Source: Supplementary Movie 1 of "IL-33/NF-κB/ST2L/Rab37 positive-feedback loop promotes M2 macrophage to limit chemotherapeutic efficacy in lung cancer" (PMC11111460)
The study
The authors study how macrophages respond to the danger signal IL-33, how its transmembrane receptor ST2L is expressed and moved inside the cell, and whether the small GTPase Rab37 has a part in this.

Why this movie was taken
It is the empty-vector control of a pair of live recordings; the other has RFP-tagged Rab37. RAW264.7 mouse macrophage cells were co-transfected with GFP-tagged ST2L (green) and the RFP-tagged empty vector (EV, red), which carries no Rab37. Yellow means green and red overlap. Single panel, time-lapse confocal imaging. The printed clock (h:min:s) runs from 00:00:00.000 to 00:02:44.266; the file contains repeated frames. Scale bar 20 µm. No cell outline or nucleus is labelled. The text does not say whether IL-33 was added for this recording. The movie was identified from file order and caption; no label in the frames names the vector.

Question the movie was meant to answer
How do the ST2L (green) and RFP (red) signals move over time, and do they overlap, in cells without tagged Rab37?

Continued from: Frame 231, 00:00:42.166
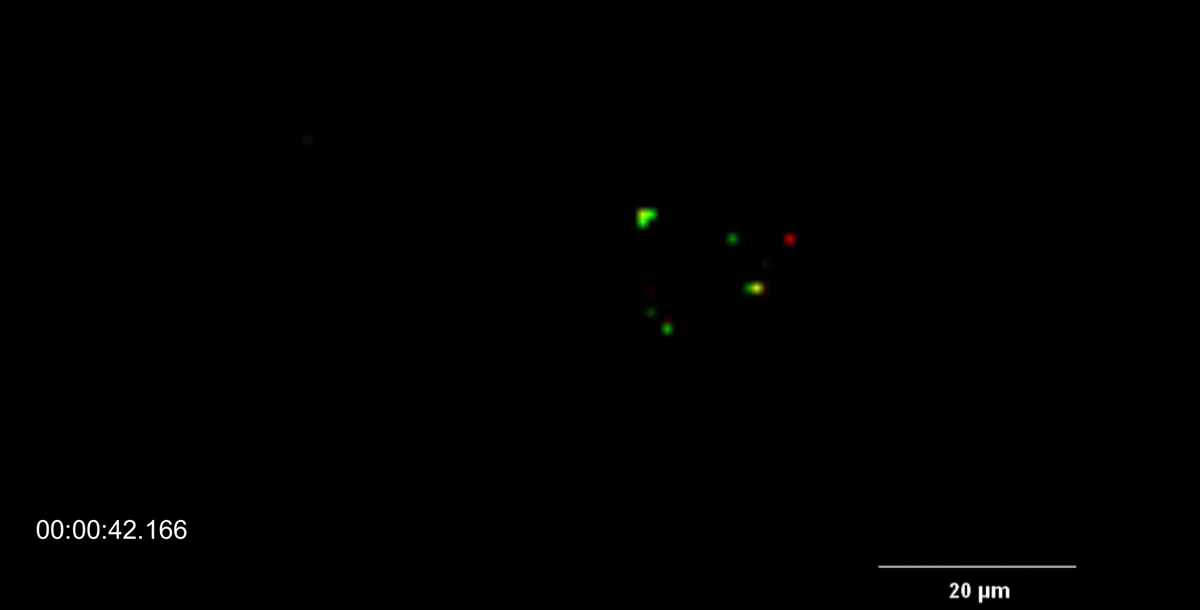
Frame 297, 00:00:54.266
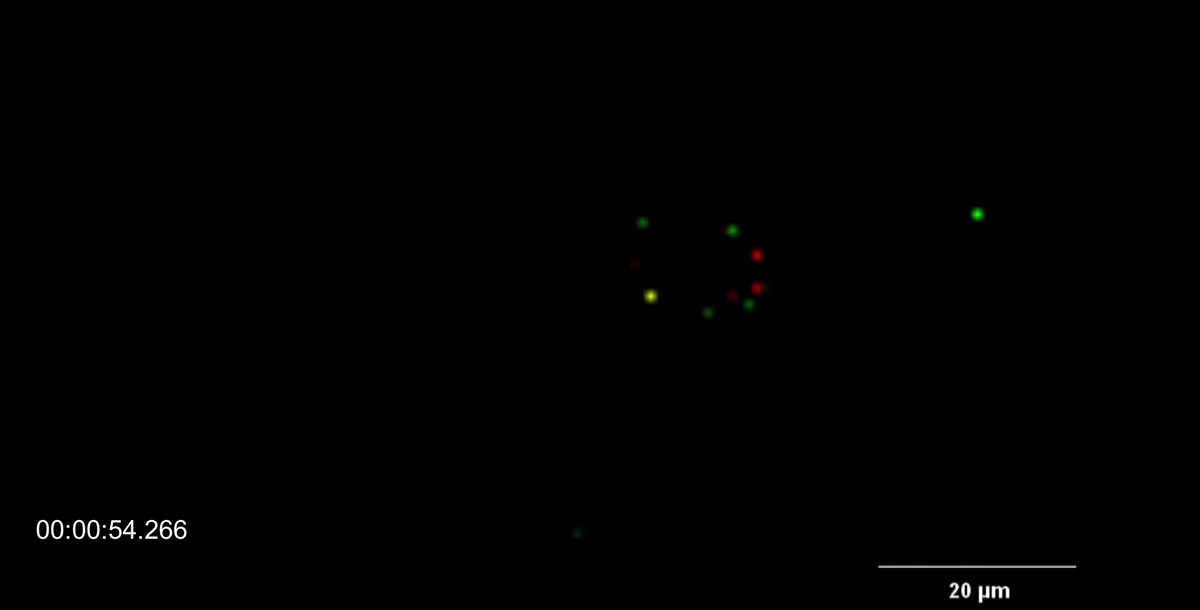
ST2L does not stay concentrated at the upper edge of the cell-sized zone. The patch shrinks to one main ST2L spot by 44.0 s, only RFP remains by 46.2 s, and both are missing at 48.4 s before a double-positive site returns at 50.2 s, again in the same places. Clustering or endosome enlargement is therefore not supported; an anchored group of compartments, sampled intermittently, is.

The signals look more like weakly detected, nearly stationary structures than travelling vesicles. On the arc's left side, one site reads both labels at 43.3 s, nothing, RFP, ST2L, both at 48.8 s, nothing, then RFP before both again at 54.3 s, always in the same place. A single compartment drifting through focus should dim both labels together, so independent, near-threshold detection or several unresolved compartments probably explains this better. Just below, ST2L appears, with gaps, within one or two grid steps of the same place, often beside RFP, suggesting adjacent rather than shared compartments.

On the opposite side, overlap recurs at one fixed site from 44.4 to 50.2 s but ends with RFP alone. No sustained joint movement is evident within the arc without tagged Rab37.

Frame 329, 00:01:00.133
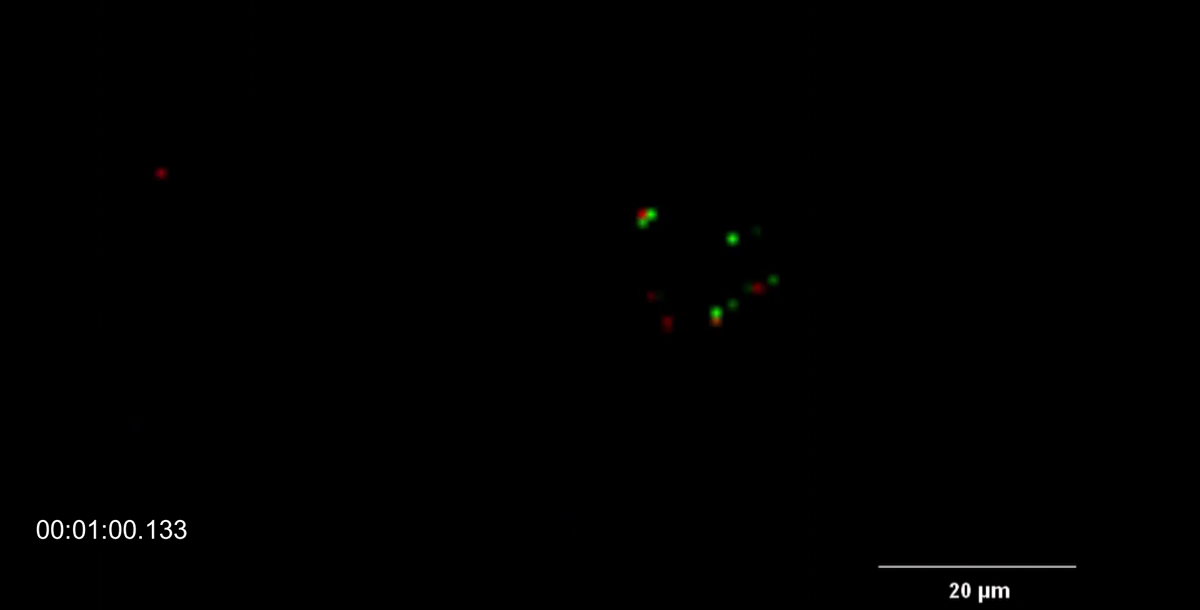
ST2L remains tied to a few nearly fixed places in the cell-sized zone, and its overlap with RFP again proves temporary. The left-side double-positive site keeps its position throughout, but becomes ST2L-rich by 57.2 s and faintly RFP-positive by 60.1 s. Nearby, bright ST2L gives way to RFP between 59.4 and 60.1 s, too fast for likely receptor degradation or sorting.

At the upper edge, both labels coincide at 56.5 and 57.2 s, then RFP occupies that spot with ST2L on two sides. These are the same three places that made up the earlier ST2L patch, which favours neighbouring compartments or an unresolved membrane patch over one moving vesicle.

Across the zone, ST2L appears about 3 µm farther up after 2.2 s, a motor-like speed. Because ST2L had been there at 54.3 s, renewed detection of a fixed site is equally plausible. No RFP accompanies it at the new site, so co-transport is not shown.

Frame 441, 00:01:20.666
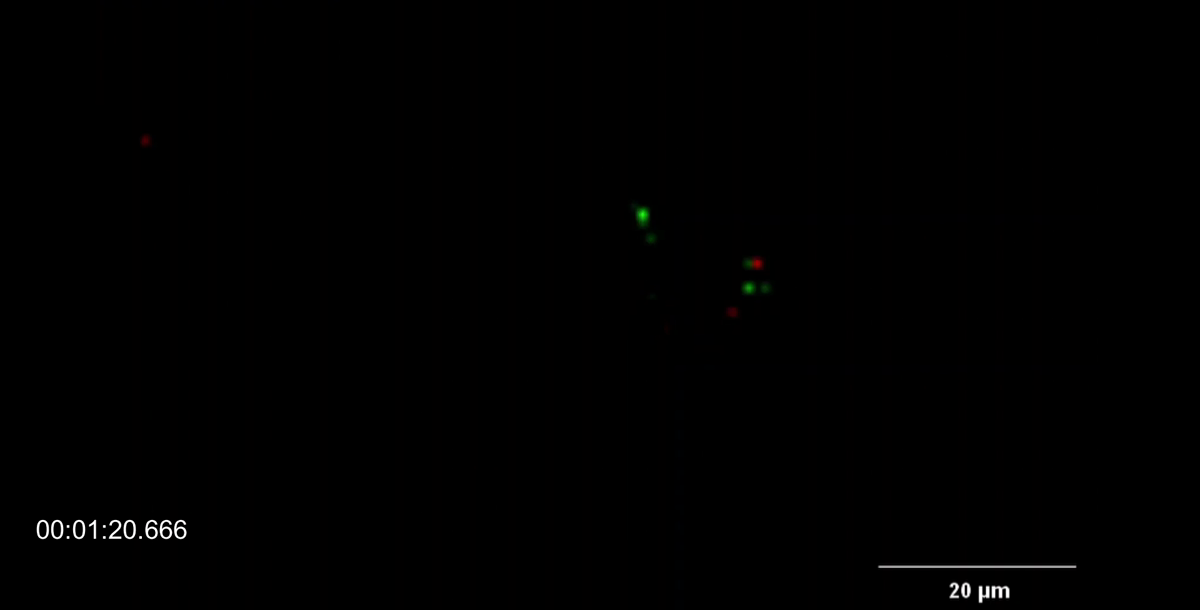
The macrophage's ST2L-bearing structures stay in nearly the same places, most clearly at the upper edge of the cell-sized zone. There, RFP with ST2L on two sides has become RFP flanked differently by 62.7 s, with ST2L now on the place RFP had held; the site is double-positive at 63.8 s, almost vanishes at 66.7 s, returns double-positive, and recovers the first arrangement at 74.1 s before mostly ST2L remains. The places recur, but which label fills each does not. That supports an anchored cluster of compartments or membrane patch, sampled intermittently, over one vesicle repeatedly loading and losing cargo.

Across the zone, ST2L gathers into patches at 63.8 s while the lower arc drops out, then the patches are gone and the arc reappears by 66.7 s. Redistribution would require many vesicles to move several micrometres together, so focus changes or weak detection fit better. At one site on the left side, RFP gives way to ST2L in place, again without co-transport.

Few sites remain at 77.0 s, but some return by 80.7 s, so receptor loss is not shown.

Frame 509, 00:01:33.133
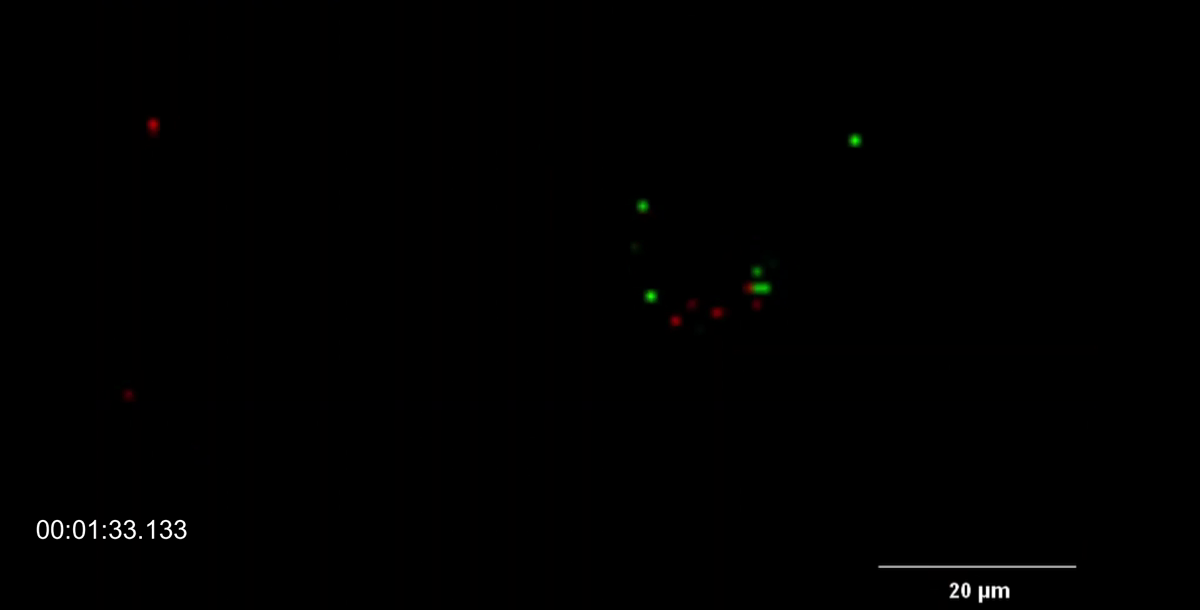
ST2L stays anchored to the same cell-sized arc, where its pairing with RFP changes but its sites persist. At the upper edge, a single site reads ST2L, RFP, both, ST2L for two samples, both, then ST2L. Its last shift of about 0.8 µm is one step of the coarse grid, so transport is not shown.

At 82.9 s, across the arc, ST2L lies on one side of RFP, but by 93.1 s the order is reversed. The pair may have turned, but more likely several neighbouring compartments, or one unresolved patch, are detected intermittently. The left-side site likewise goes from ST2L to RFP in place between 84.7 and 86.2 s, without co-transport.

Over 50 µm away, signal appears in 7 of the 10 scans since 80.7 s, all within about 2 µm and sometimes double-positive. It lies about 4 to 5 µm beyond its place at 59.8 s, in one direction, so a slowly moving structure, probably in another cell, is well supported. The new outlying ST2L spot, about 15 µm from the nearest site 2.2 s earlier, is too far for vesicle transport.

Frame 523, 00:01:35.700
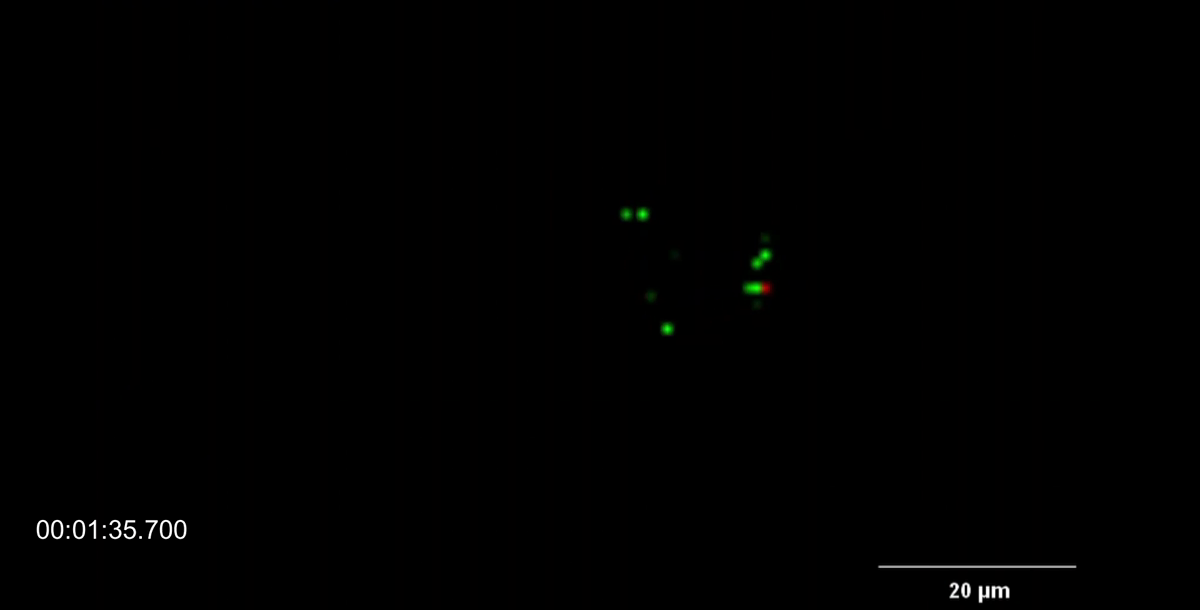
The macrophage keeps ST2L along the same cell-sized arc, but ST2L and RFP remain neighbours rather than shared cargo. On the arc's far side, a short row of ST2L with RFP at one end reverses order within one step: by 94.6 s RFP lies at the opposite end, and by 95.7 s ST2L brightens beside it, including where RFP had been. The 93.1 and 93.9 s patterns are repeats, so the flip took about 1.5 s at most. This weakens my idea that a pair turned; several close compartments, or one unresolved patch, sampled intermittently fits better.

Above it, ST2L sites shift by only a grid step or so, consistent with a patchy edge or vesicle cluster. In the lower arc, RFP is lost, and strong ST2L appears one diagonal grid step from one of the lost RFP sites, at a place that carried both labels at 90.2 s; this is again recurrence, not sorting. Most signals dim together at 94.6 s before ST2L recovers, so focus or detection changes probably contribute. The outlying ST2L spot and both distant RFP spots go undetected in these two scans. No co-transport appears.

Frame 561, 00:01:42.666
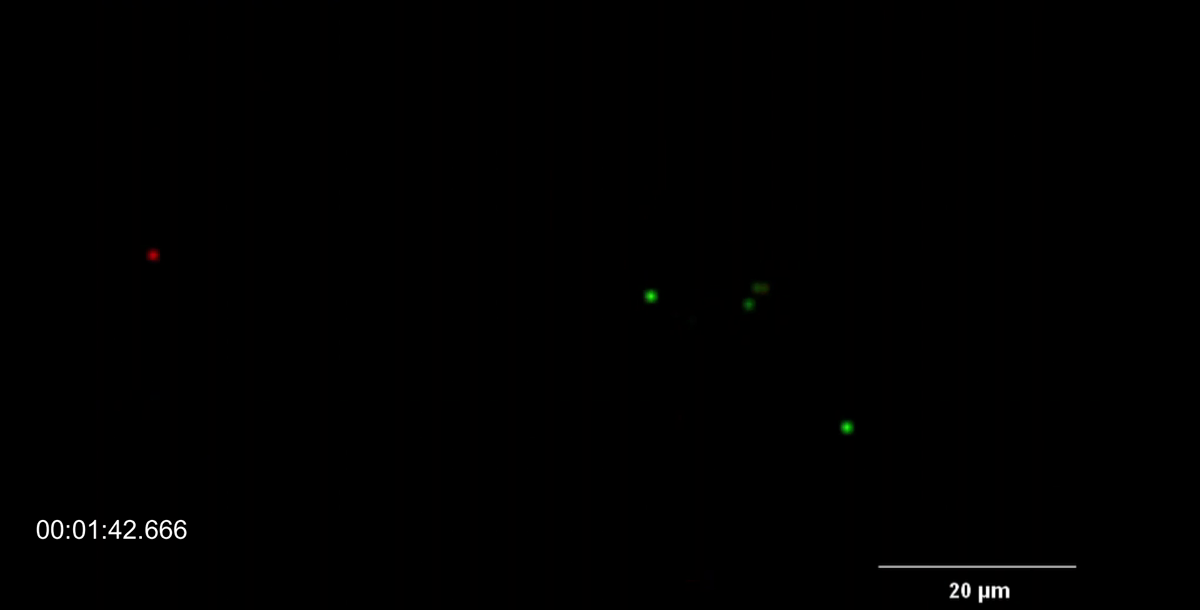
The macrophage's ST2L stays tied to fixed sites, best seen on the inner left side of the cell-sized arc. There, faint ST2L at 95.7 s brightens by 98.3 s, gives way to RFP at 100.5 s, then returns at 101.6 and 102.7 s without measurable displacement. Cargo is unlikely to leave and reload so quickly; intermittent detection of a compartment, or of several within one unresolved spot, fits better.

The upper-edge ST2L pair similarly disappears by 98.3 s and returns by 100.5 s at the same two places, one now also carrying RFP, so overlap again develops without joint movement. Most sites dim or vanish after 101.6 s, too abruptly for likely receptor degradation; focus or detection loss is more plausible.

More than 50 µm away, an RFP spot becomes double-positive in exactly the same place 1.5 s later, modestly supporting a real structure, perhaps in another cell, though it soon disappears. The new outlying ST2L spot, about 16 µm from the arc's nearest site, is too far for vesicle transport.

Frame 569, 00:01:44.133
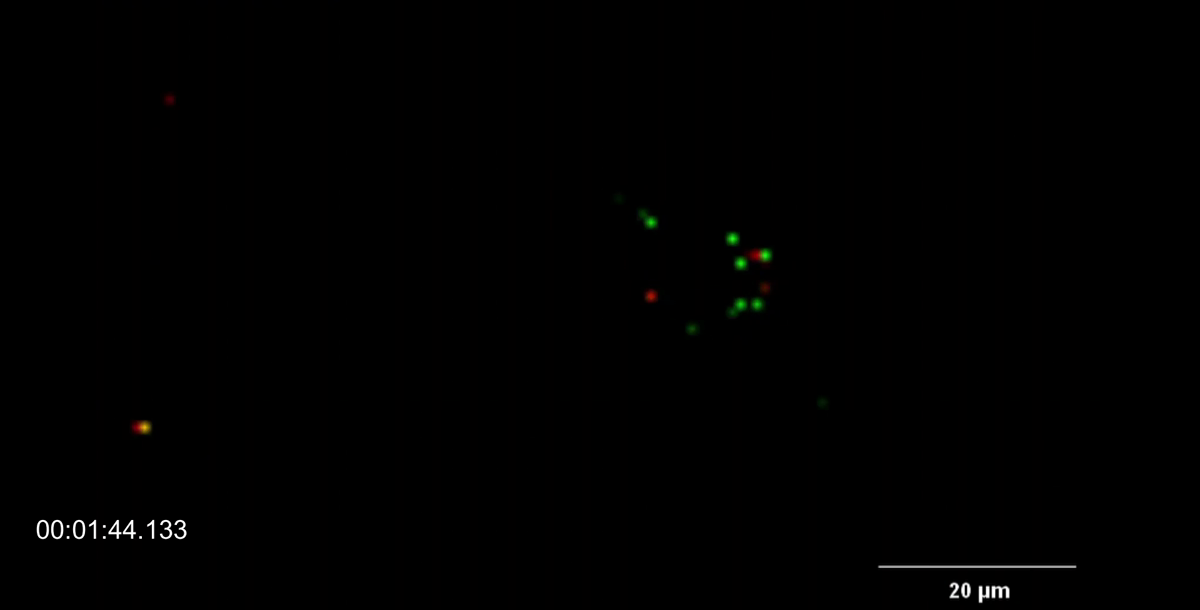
The macrophage's ST2L is detected again across the cell-sized zone, so the preceding loss was not receptor degradation. From a few spots at 103.4 s, the zone fills with about nine ST2L sites by 104.1 s, too quickly for new synthesis. Many lie several micrometres from any previous spot, so restored focus or detection fits better than vesicle delivery.

One site on the inner left side switches from bright ST2L to RFP without moving, probably repeating the alternation described earlier there. Across the zone, one ST2L spot gives way to two, each about one grid step to either side. This could be vesicle fission, but sampling of a close cluster is likelier. Nearby, RFP touches an ST2L spot without clear overlap, suggesting neighbours rather than shared cargo.

The bright outlying ST2L spot vanishes, and a faint one appears about 3.6 µm away, so continuity is doubtful. The only clear overlap is over 50 µm away, beside another RFP spot, and shows no joint movement. The 102.7 and 103.4 s patterns match, so they do not prove a pause.

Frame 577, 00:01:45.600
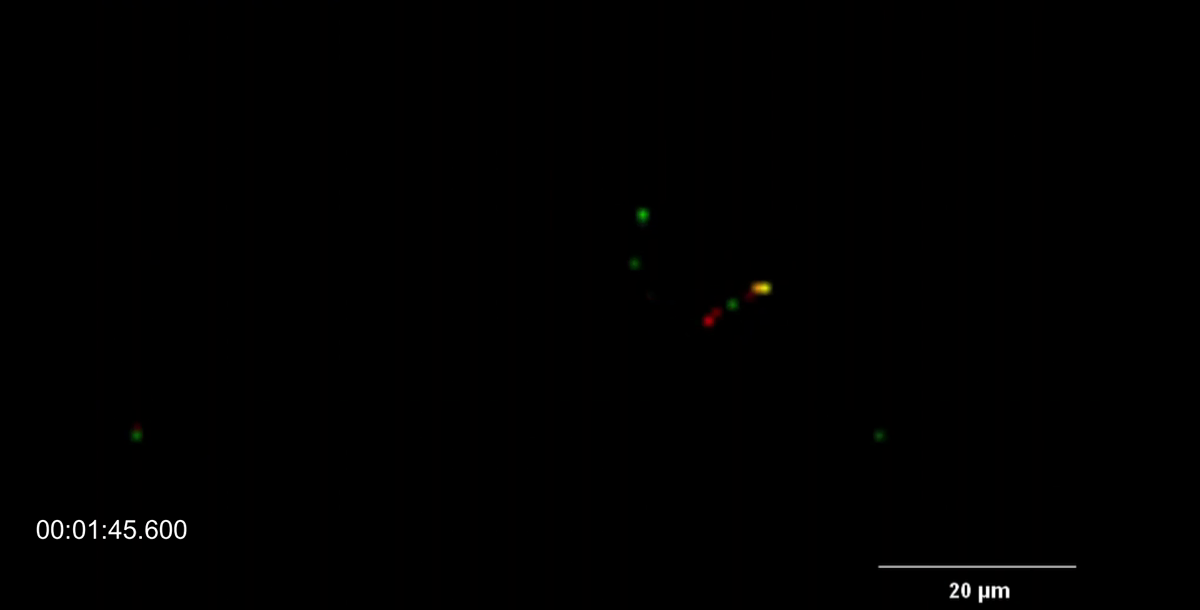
The macrophage's ST2L stays within the same zone but is detected at about half as many sites, too abrupt a loss for receptor degradation. At the same time, a faint RFP site on the side facing the outlying spot becomes strongly double-positive in place and extends one grid step inward. An ST2L spot about 1.6 µm away has gone, so delivery at motor-like speed is conceivable, but this same place already carried both labels at 101.2 s and no path is visible. Renewed detection of a fixed patch is likelier.

From there, RFP, ST2L and RFP sites form a row about 7 µm long, mostly side by side, which could be a sparsely sampled membrane edge or neighbouring compartments. At the upper edge, brightness passes between two adjacent ST2L sites, which does not require transport.

More than 50 µm away, faint RFP remains with ST2L beside it, supporting a real structure there. The new outlying ST2L spot, nearly 7 µm from the last, is probably not the same vesicle.

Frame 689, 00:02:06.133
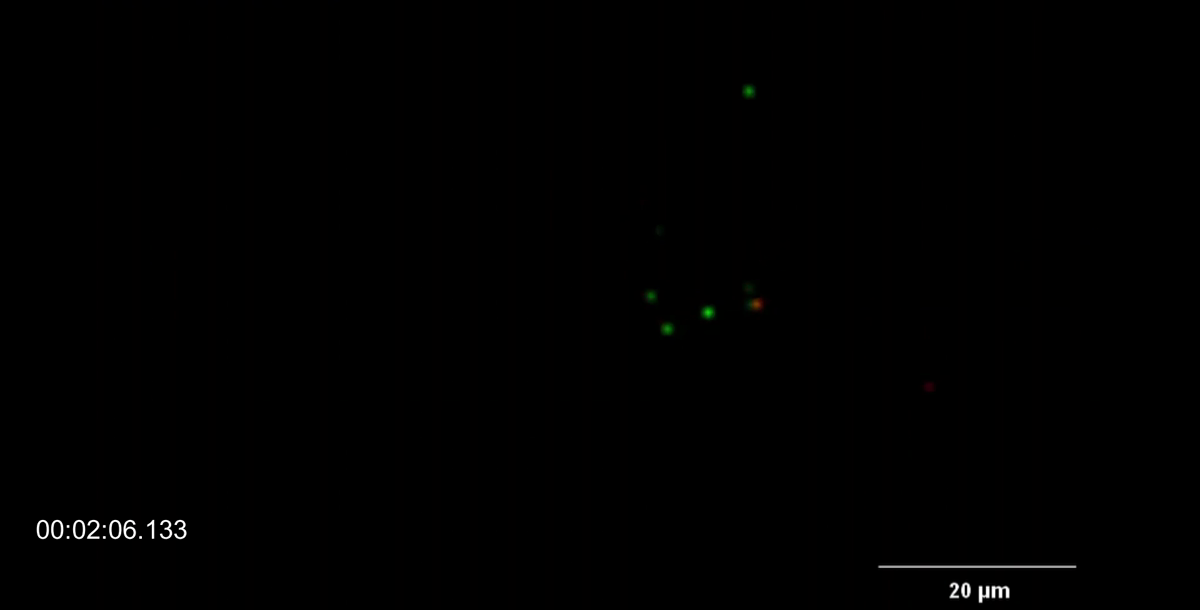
The macrophage's ST2L keeps returning to fixed places rather than staying lit at them. At the left end of the lower arc, ST2L is detected in exactly the same position in 5 of the 11 scans from 111.1 to 125.0 s and is undetected between them; RFP joins it clearly only at 119.5 s. A tethered compartment, a tight cluster or a membrane patch near the detection limit would behave this way, and its brief overlap needs no tagged Rab37.

The double-positive site facing the earlier outlying spot is RFP-only at 111.1 s, double-positive again at 112.6 s, then strongly ST2L-positive by 122.5 s, with the same roughly 1.6 µm footprint. This favours one fixed structure, or a tight cluster, detected in each label at different times. By 126.1 s it is undetected, with a mixed site about 1.6 µm below. At the upper edge, ST2L is only faint after 108 s, while the lower arc still shows bright spots.

More than 50 µm away, a structure shifts about 5 µm in one direction between 108 and 120 s, roughly 0.4 µm/s, detected as RFP, ST2L, mainly RFP and then ST2L beside RFP. Slow movement of a cell process or compartment fits. Other outlying spots do not recur.

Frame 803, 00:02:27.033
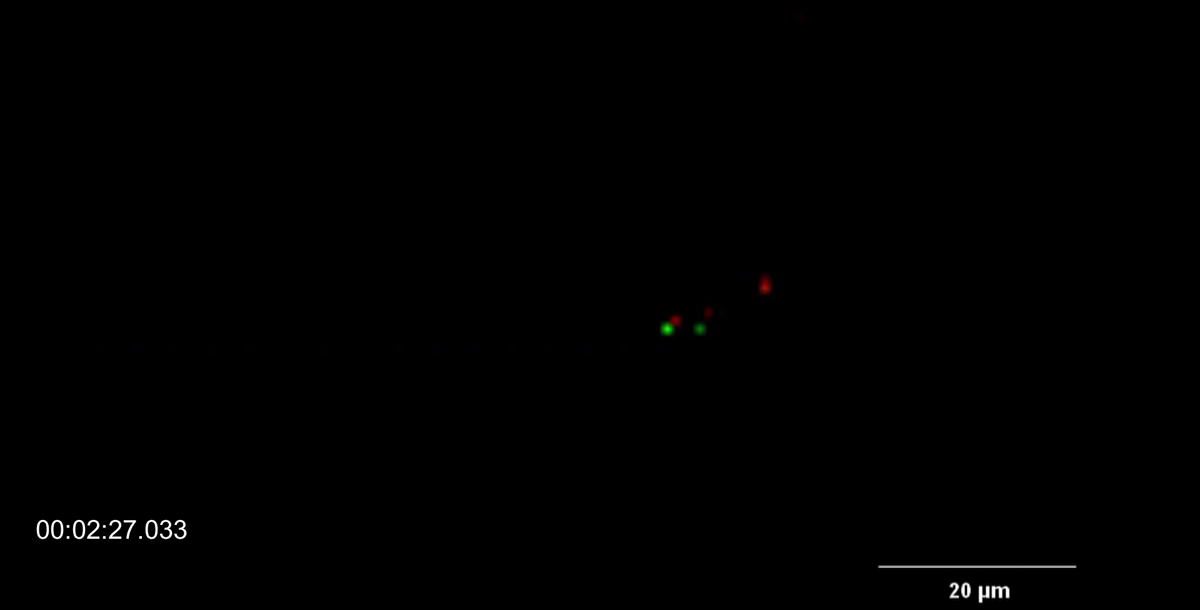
The macrophage keeps ST2L at an anchored site at the left end of the lower arc, the strongest evidence of a recurring place so far. ST2L is detected there in 10 of the 16 scans from 126.5 to 147.0 s, in runs of up to three, with RFP joining it at 137.5 and 145.6 s and nothing clear in four scans. The site one grid step away diagonally carries ST2L at 133.1 s, then mostly RFP, with gaps. A tethered cluster or membrane patch, probably several unresolved compartments, fits better than one vesicle repeatedly exchanging cargo.

Across the arc, one site likewise goes from ST2L to RFP and then both, is undetected at 143.7 s, returns as ST2L at 144.5 s and reads RFP at 147.0 s, with no joint movement. The upper edge, by contrast, shows ST2L only occasionally.

ST2L almost disappears at 140.1 s while RFP stays bright, and it is back by 141.5 s, too soon for degradation and resynthesis. Focus loss alone, which I have often favoured, should dim both labels in shared structures, so separate compartments or independent weak detection must contribute. The bright outlying ST2L spots again do not recur.

